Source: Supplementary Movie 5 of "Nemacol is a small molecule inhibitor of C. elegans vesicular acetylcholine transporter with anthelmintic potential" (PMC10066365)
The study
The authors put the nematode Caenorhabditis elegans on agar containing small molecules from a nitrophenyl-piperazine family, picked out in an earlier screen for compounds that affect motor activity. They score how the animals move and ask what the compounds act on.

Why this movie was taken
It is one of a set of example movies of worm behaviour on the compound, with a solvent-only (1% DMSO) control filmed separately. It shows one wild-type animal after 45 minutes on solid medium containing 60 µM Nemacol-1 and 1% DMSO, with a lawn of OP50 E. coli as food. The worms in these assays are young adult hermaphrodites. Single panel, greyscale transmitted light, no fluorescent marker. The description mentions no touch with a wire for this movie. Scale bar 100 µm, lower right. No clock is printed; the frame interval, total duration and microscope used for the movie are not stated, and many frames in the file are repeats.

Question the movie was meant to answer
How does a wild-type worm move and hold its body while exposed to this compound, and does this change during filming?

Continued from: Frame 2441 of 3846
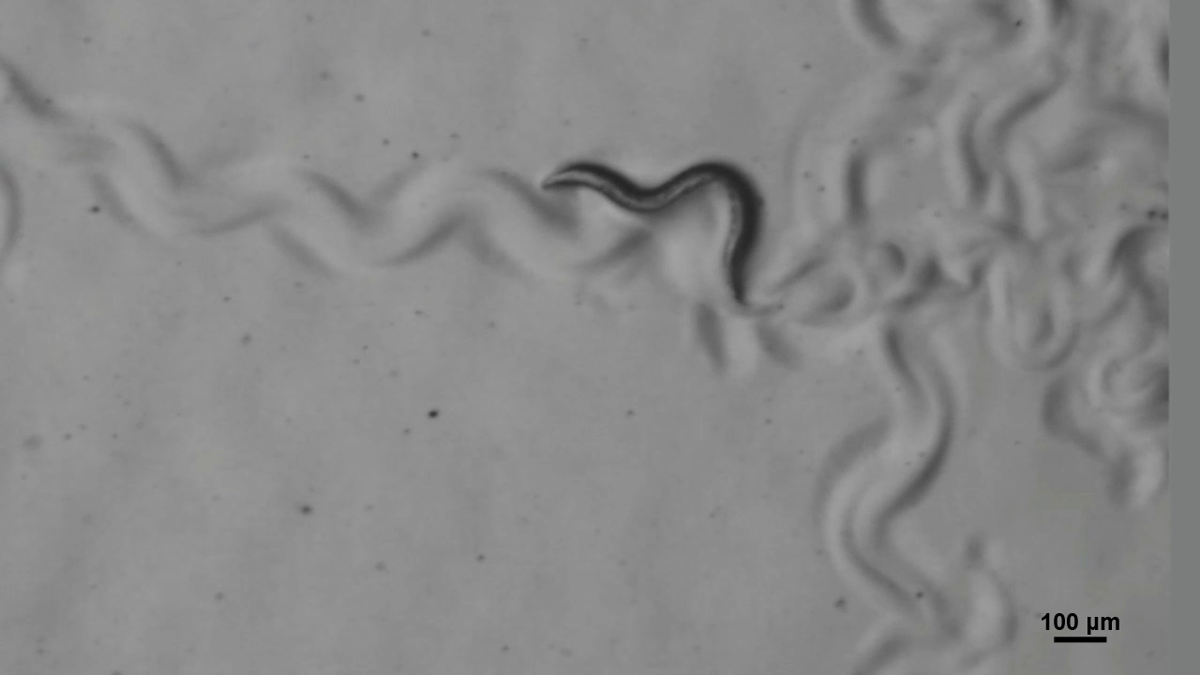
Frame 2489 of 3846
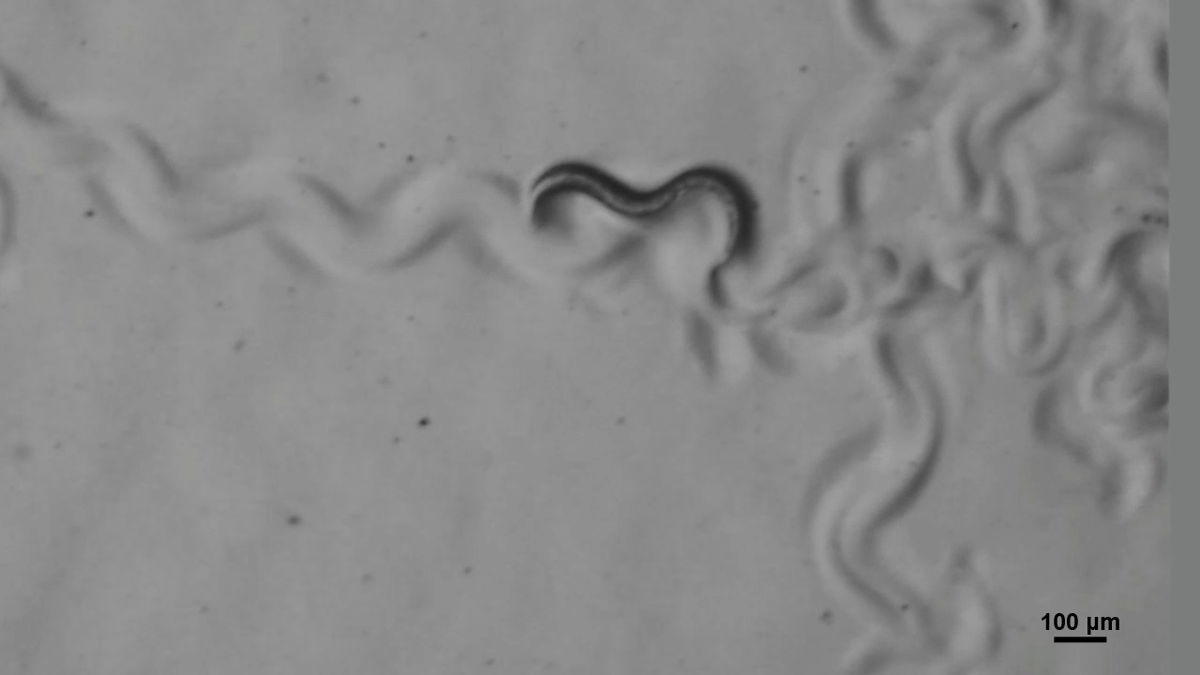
The worm keeps creeping forward, and its newest head bend deepens instead of reversing. The front curves over into a short hook, while the crest and trough behind stay nearly fixed on the agar. At the rear, the narrow tail withdraws up its groove; the dark stub below a sharp kink lengthens as the body leaves and keeps its place, so it is probably the emptied groove wall joined to the tail by fluid. The advance is roughly 80 µm, mostly early in the interval and then slowing, so body segments still pass bends backward.

Muscle on the inner side of the head bend is probably staying active while the switch to the opposite side is delayed. In my earlier notes, prolonged head bends led to rings, so this could be the start of another, weakening the idea of lasting recovery. But the hook is still open, and a normal head swing or steering turn could pass through the same posture. The dark blur beneath the tip may partly be groove or fluid edge, so the hook's exact depth is uncertain.

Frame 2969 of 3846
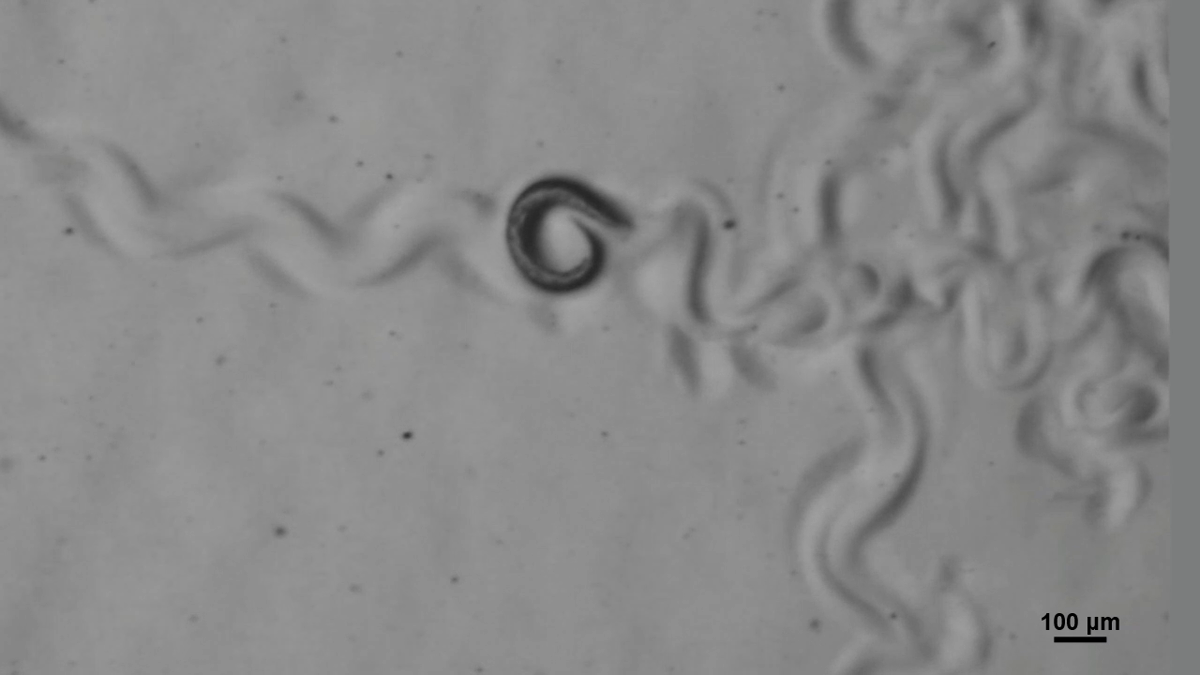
The worm coils again: its head resumes bending to the same side and no opposite bend follows. First the hook lengthens into a nearly straight limb, and the front almost halts, a point where the head could have swung back. Instead it curls farther inward and winds quickly into a ring about 200 µm across. The rest of the body slides roughly 300 µm along its own path, so the older opposite bend runs off the rear. Waves therefore still travel and thrust continues, but the travel is spent going round the ring.

This strengthens the idea that the alternating crawl was a lull rather than lasting recovery. Head motor neurons probably restart the same bend when they should switch sides, which fits unstable cholinergic drive or feedback but does not identify the target. An omega turn remains possible until the worm exits or stays.

The leading end is blunt as it clears the fluid edge, while the trailing end thins to a fine point before it is drawn in. This is the pairing expected of a worm moving head first, and it makes the head assignment fairly secure.

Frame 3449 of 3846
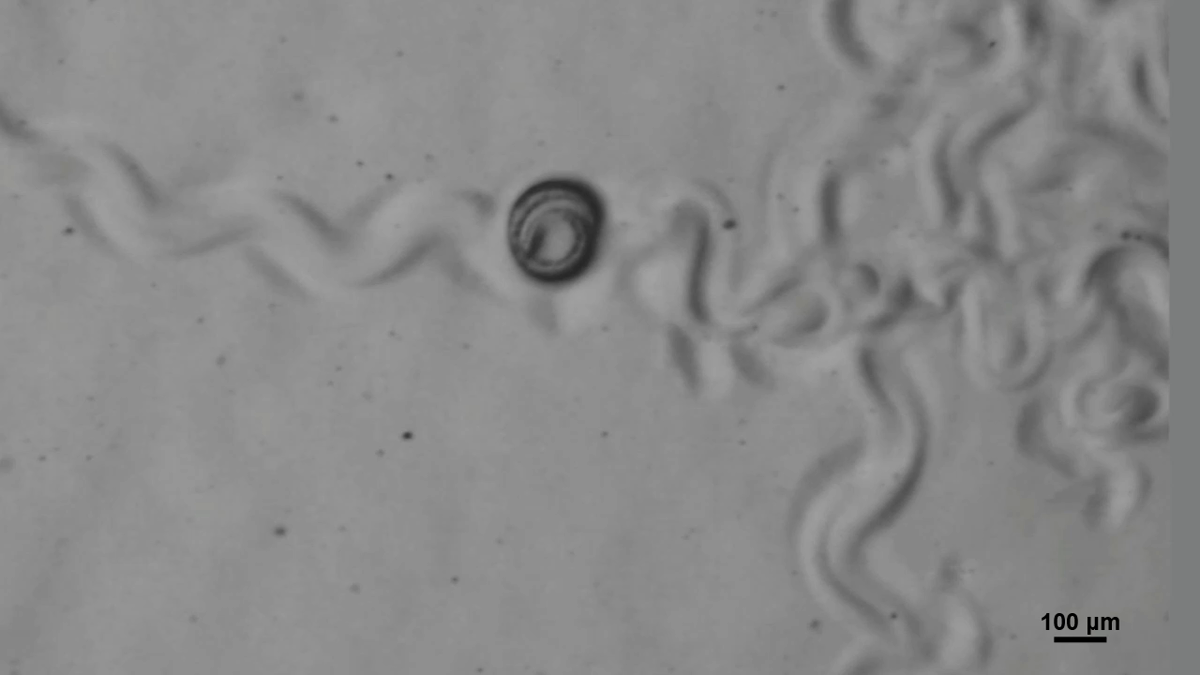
The worm stays in its coil and winds it tighter, instead of sweeping out as it would in an ordinary omega turn, so that reading is now less likely. It first slides its outer end, the tail, into the ring, then briefly pushes it back out as the inner end draws back, then slides forward again. This small back-and-forth is probably a short reversal along its own path, so the body can still move both ways, but neither movement opens the ring.

Later the head end curls onward beneath the outer limb, and the body becomes an overlapping spiral just under 200 µm across, much like the earlier compact disc. Muscle on the inner side is probably shortened along nearly the whole body. The worm's return to this posture after alternating crawling supports recurrent coiling rather than lasting recovery.

Unstable cholinergic drive, or feedback that fails to end a bend, could explain this, but the posture alone cannot identify Nemacol-1's target.

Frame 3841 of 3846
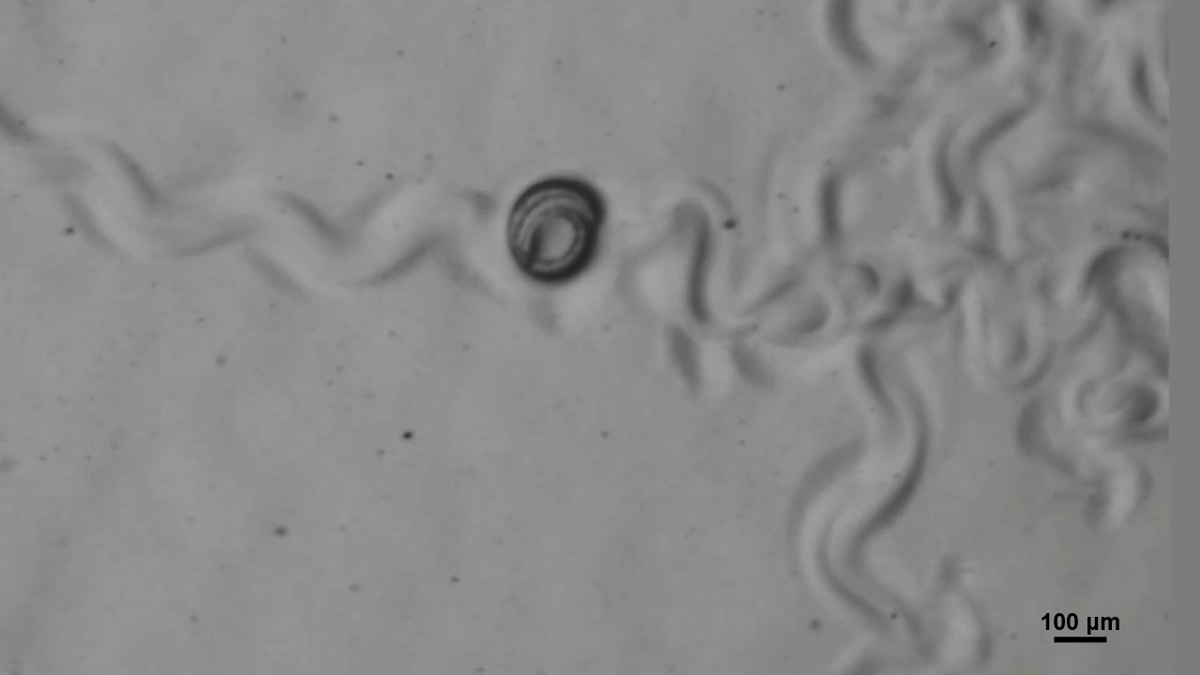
The worm stays wound in its spiral and barely moves, so the tight coil has become a held posture rather than a turn in progress. The only clear change is inside the disc: the dark cleft beside the inner end lengthens by about 20 µm toward the outer limb, mostly in the first half of the interval, and then settles. The body has probably slipped slightly along its own coil, but no opposite bend starts and neither end emerges.

A worm in an omega turn usually sweeps out, so this halt further weakens that reading, although repeated frames may exaggerate its length. Inner-side muscle may be holding tone, or the coil may persist with little active contraction, held by the surrounding fluid film; posture alone cannot tell.

Over the movie, the animal alternates between coils to either side and a bout of ordinary waves, then ends coiled. That fits intermittent loss of bend switching, probably through disturbed cholinergic signalling, rather than paralysis or lasting recovery. The target remains unidentified.

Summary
The worm crawls when head motor circuits alternate dorsal and ventral bends and cholinergic and GABAergic motor neurons pass each bend along the body-wall muscle. Only frame numbers give time here, because the frame interval is unknown and many frames repeat.

The worm begins in a hairpin (frame 1), slides forward through its own bend (481) and winds into a ring (961), then into a compact disc under 200 µm across, from which the head pokes out without carrying the body away (1441). It breaks out and coils toward the opposite side (1921), so neither muscle side is permanently dominant. It then unwinds into alternating bends (2177) and, after a pause, crawls modestly (2425–2489). A head bend that fails to reverse starts another ring (2969), which tightens, after one brief backward slip (3449), and is held almost still to the end (3841).

Muscle and wave propagation therefore still work. The likely fault is intermittent failure to end one bend and start the opposite one. The same end leads every clear advance; it looks rounded when free of groove edges while the other end tapers, so nearly all the movement is forward and the head is fairly secure.

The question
The movie answers this partly. It shows clearly how this worm behaves: it coils repeatedly, shifts its body by only about 0.9 mm in all, little more than its own length, and briefly makes ordinary waves. Its behaviour changes during filming, from coiling (frames 1–1921) to alternating bends and slow crawling (2177–2489) and back to coiling (2969–3841), so there is no lasting recovery. Tight coils at 1441 and 3841, with the S-shaped crawl at 2425 between them, show this best.

It cannot show that Nemacol-1 is the cause, since it contains one animal with no pre-drug period. In the separate solvent-control movie, one worm keeps shallow alternating bends; after a touch it reverses and folds into an omega turn, but its head sweeps out and leads it away, unlike the held coil here. That comparison is of single animals at different exposure times. Disturbed cholinergic signalling is a plausible explanation, because worms with a defective or blocked vesicular acetylcholine transporter coil in other work [PMC8664489, PMC3341389], but posture does not identify the target.

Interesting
1. The worm coils toward both sides of its body (1441, 1921). This suggests faulty switching rather than a fixed dorsal or ventral bias. I am fairly confident of the observation, less of the cause. Calcium imaging of head motor neurons and opposing muscles on the compound would test it.

2. The body feeds into rings along its own path, especially between 2489 and 2969, so waves and thrust persist while direction fails. The fault may lie in head bend reversal rather than propagation along the body. I am moderately confident: the head leads into the rings, but no neuron was recorded. Curvature maps with a head marker, and optogenetic activation of head motor neurons, could test this.

3. The final coil is held almost motionless (3841). It could reflect sustained muscle tone, or a relaxed body held by its fluid film. I am unsure, and repeated frames may exaggerate the hold. Muscle calcium imaging during held coils, or relaxing the muscle optogenetically, would separate these.

